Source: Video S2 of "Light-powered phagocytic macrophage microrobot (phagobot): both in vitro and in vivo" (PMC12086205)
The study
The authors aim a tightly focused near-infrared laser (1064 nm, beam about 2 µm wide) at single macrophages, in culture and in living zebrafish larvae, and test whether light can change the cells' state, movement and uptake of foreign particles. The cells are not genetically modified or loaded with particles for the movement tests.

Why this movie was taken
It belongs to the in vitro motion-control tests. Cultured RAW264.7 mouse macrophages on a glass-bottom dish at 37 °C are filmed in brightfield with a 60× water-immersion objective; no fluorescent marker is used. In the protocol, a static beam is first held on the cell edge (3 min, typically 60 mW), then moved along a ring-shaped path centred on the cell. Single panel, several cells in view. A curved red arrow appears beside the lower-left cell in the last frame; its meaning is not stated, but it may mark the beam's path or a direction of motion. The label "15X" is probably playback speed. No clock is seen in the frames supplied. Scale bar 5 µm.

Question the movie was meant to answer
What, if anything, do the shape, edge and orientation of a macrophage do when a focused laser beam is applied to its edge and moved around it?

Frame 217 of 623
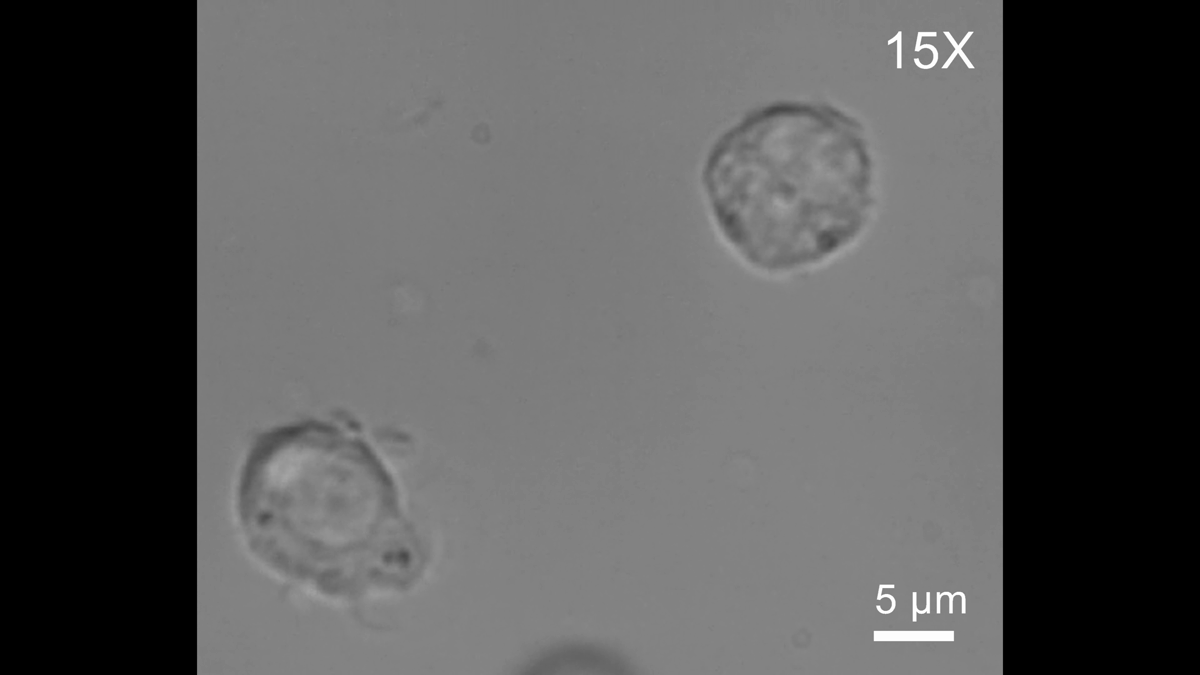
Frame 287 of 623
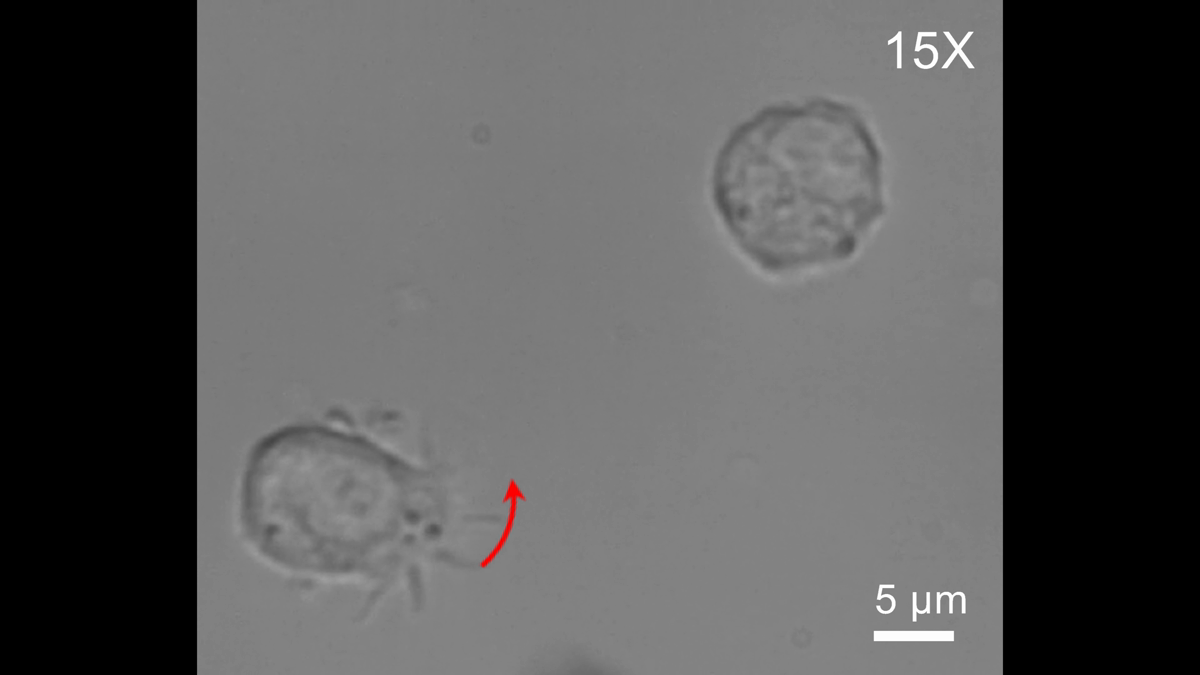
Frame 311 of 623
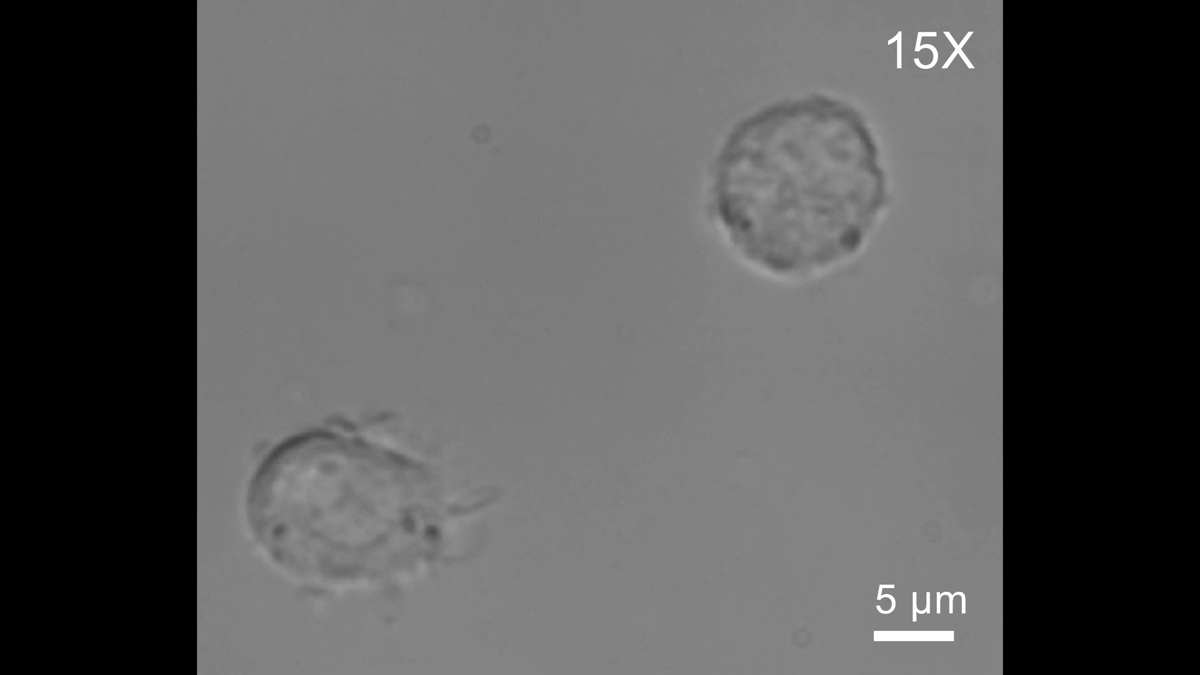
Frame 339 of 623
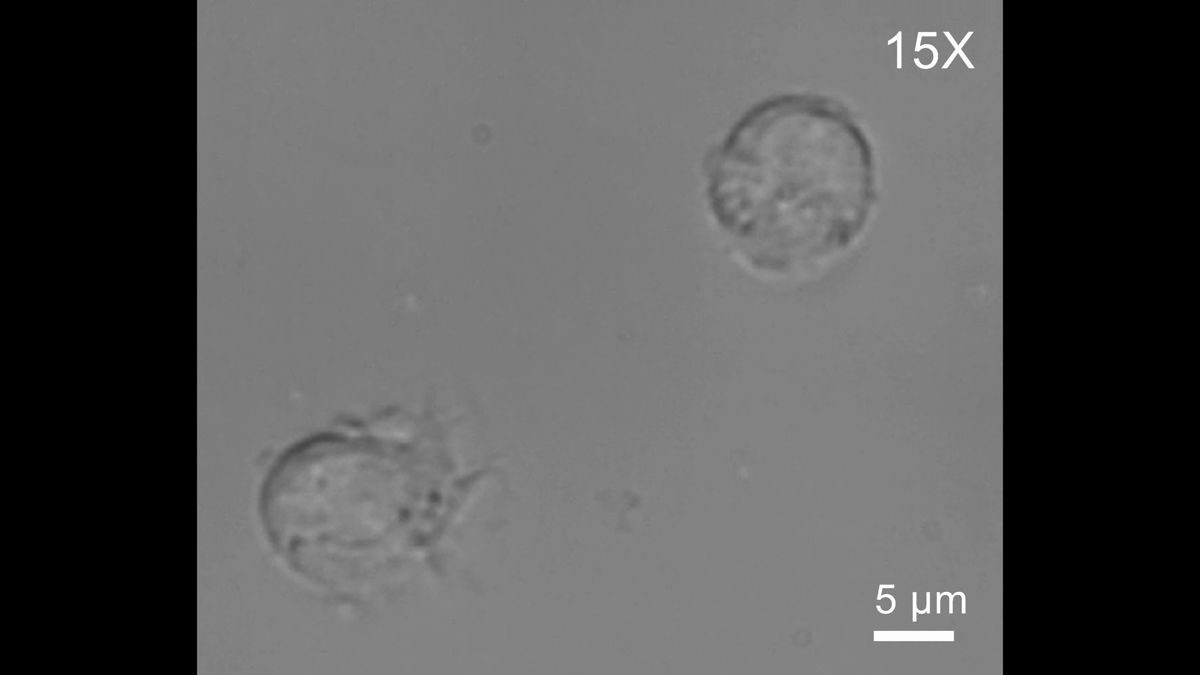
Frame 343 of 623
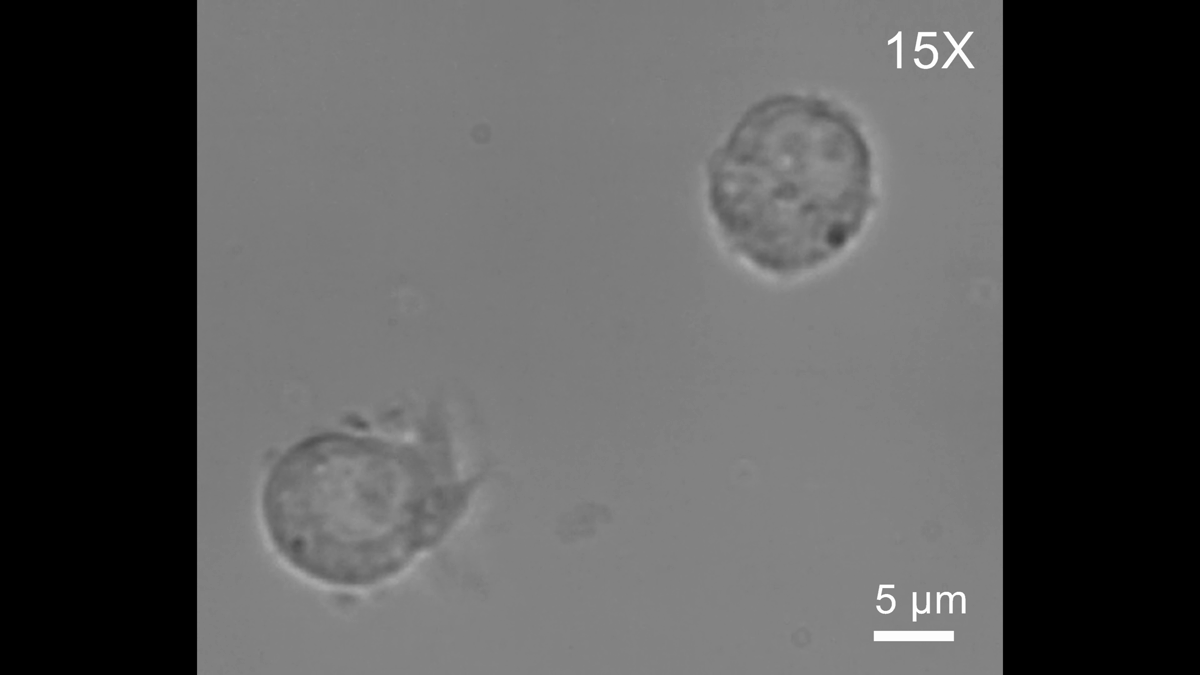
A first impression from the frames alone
Each new front begins on the counterclockwise side before the marker is drawn there. Seen: a thin process and straightened flank are present at the next site around the time dot 2 is drawn. The upper-flank sheet (339-377) exists before dot 3 (by 388). The broad apical sheet (495-529) exists before dot 4 (by 544). New protrusion always opens on the same shoulder of the old front. Inference: either an undrawn beam was already moving, or the polarised cell has its own lateral protrusion wave and the operator moved the beam to follow it. The second case would reverse part of the apparent causality. A brief cue might start a front that then turns with a fixed handedness.

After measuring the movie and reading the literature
Sparse beam markers blur who leads whom
In one cell, new edges appear before the drawn laser marker at 3 of 3 later sites, but the marker is shown only now and then, and at the one site where the paper's figure fills the gap, the beam was drawn there before the new edge.

Who leads, beam or cell, cannot be settled here: no beam log, clockwise run or polarised unirradiated cell was found, and everything below is one cell.

The bare timing is real at 3 of 3 later sites. A thin process appears at 223-229, before dot 2 at 231; a flank sheet at 343-357, before dot 3 at 383; apical filopodia and sheet from about 455-475, before dot 4 at 543. But the dot is a caption. It sits motionless in four spells, with gaps of about 120 frames in which no position is shown. A lead over that marker is not a lead over the beam.

The paper's Fig. 3a draws beams inside those gaps. I matched its 1-4 min panels by eye to frames about 187, 289, 357 and 537 and transferred the dots to about 61, 74, 98 and 166 degrees counterclockwise from straight down. In 1 of 4 the beam is ahead: at 187 by about 35 degrees, more than 30 frames before the supposedly early process arose at about 60-66 degrees. This reverses the claim at site 2. In 2 of 4 (289, 537) beam and front are level within about 10 degrees. In 1 of 4 (357) part of the sheet lies 25-35 degrees beyond the beam, as the first reader said for site 3.

Site 4 is untested: no beam is drawn between 415 and about 537, while the front reaches 165-166 degrees by 425-473. Other measurements also go against a simple beam-first story: the front mean lies about 9 degrees counterclockwise of dot 3 at 409, and about 30 and 22 beyond dot 4 at 557 and 577. Against a one-handed wave, the front lags dot 2 at 261 and moves back clockwise from 193 to 175 by 617.

'Always the same shoulder' fails. At 257-297 filopodia open on the clockwise side, and the figure marks some there.

Elsewhere, S3 shows the same mismatch with intermittent markers (1 of 3 movies opened). In S1, one cell after a static beam, the front wanders without steady turning, and the unirradiated neighbour has no travelling front; both are read by eye from a kymograph.

The likeliest account (about 60%) is that the beam was already moving on its programmed ring while undrawn, under a broad front that straddles it. Heating, pulling and cell-made splitting are not separated. Operator-following or intrinsic handedness is less likely but not excluded. Matched panels labelled one minute apart lie 102, 68 and 180 frames apart, so timings from this example are approximate.

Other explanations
1. Intrinsic one-handed lateral protrusion wave, with the operator following (about 12%). For: front ahead at sites 3 and 4 (343-357, 425, 557). Against: beam ahead at about 187; clockwise filopodia at 257-297; the front moves back clockwise after 557; in S1 (1 of 1 cell) the front stays at about 250-300 deg after laser-off, wandering both ways, read by eye from the kymograph. Not excluded.
2. Broad front or pseudopod splitting, with the beam favouring one side (about 40% as a contributor; may hold together with the main explanation). For: protrusions on both sides at 257-305 and in Fig. 3a at 2-3 min; front partly ahead late. No measure of selection was made.
3. Optical pulling of filopodia, the authors' proposal. Compatible; cannot be separated from heating here. Untested.
4. Focus or debris artefact. Focus jumps (195, 341, 379) and debris (343-375) spoil some numbers, but the protrusions persist across in-focus frames.
5. Whole-cell rotation carrying the front. Granules move round with it; contributes, not quantified.

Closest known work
Opened: only PMC12086205 (source). Same cell; it reports beam-driven turning and draws the missing beam positions; it gives no timing analysis in the parts read. What is left: the front's CCW edge partly ahead of the drawn beam late in the turn, in one cell.
Not opened, openings of abstracts seen in search only: PMC2668753 (ordered pseudopod placement without cues, Dictyostelium; no laser); PMC2729408 (cue biases alternating left/right splitting; alternating, not one-handed); PMC12088397 (competing pseudopods, a model); PMC10942803 and PMC6527183 (cell chirality in myoblasts and endothelium on micropatterns). Searches for laser-guided leading edges and 1064 nm guidance of immune cells gave no direct match, a weak negative.

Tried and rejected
Centroid over all angles was captured by the black image border, so its 'front' values in a check are not used; replaced by a 5-215 deg window. Control segmentation caught the '15X' text; redone in a smaller box. A full-resolution kymograph run returned nothing; redone at half size. A check crashed at the control row: no numerical control front, no S1 front angle, no slope; both controls rest on the kymograph image. The figure was not available as a file, so panels were matched by eye. The measure sees the obvious first front (frame 189, strength 27) but loses the broad sheet at about 370-410. A uniform 'beam always leads' reading was rejected: 1 of 4 figure panels supports it.

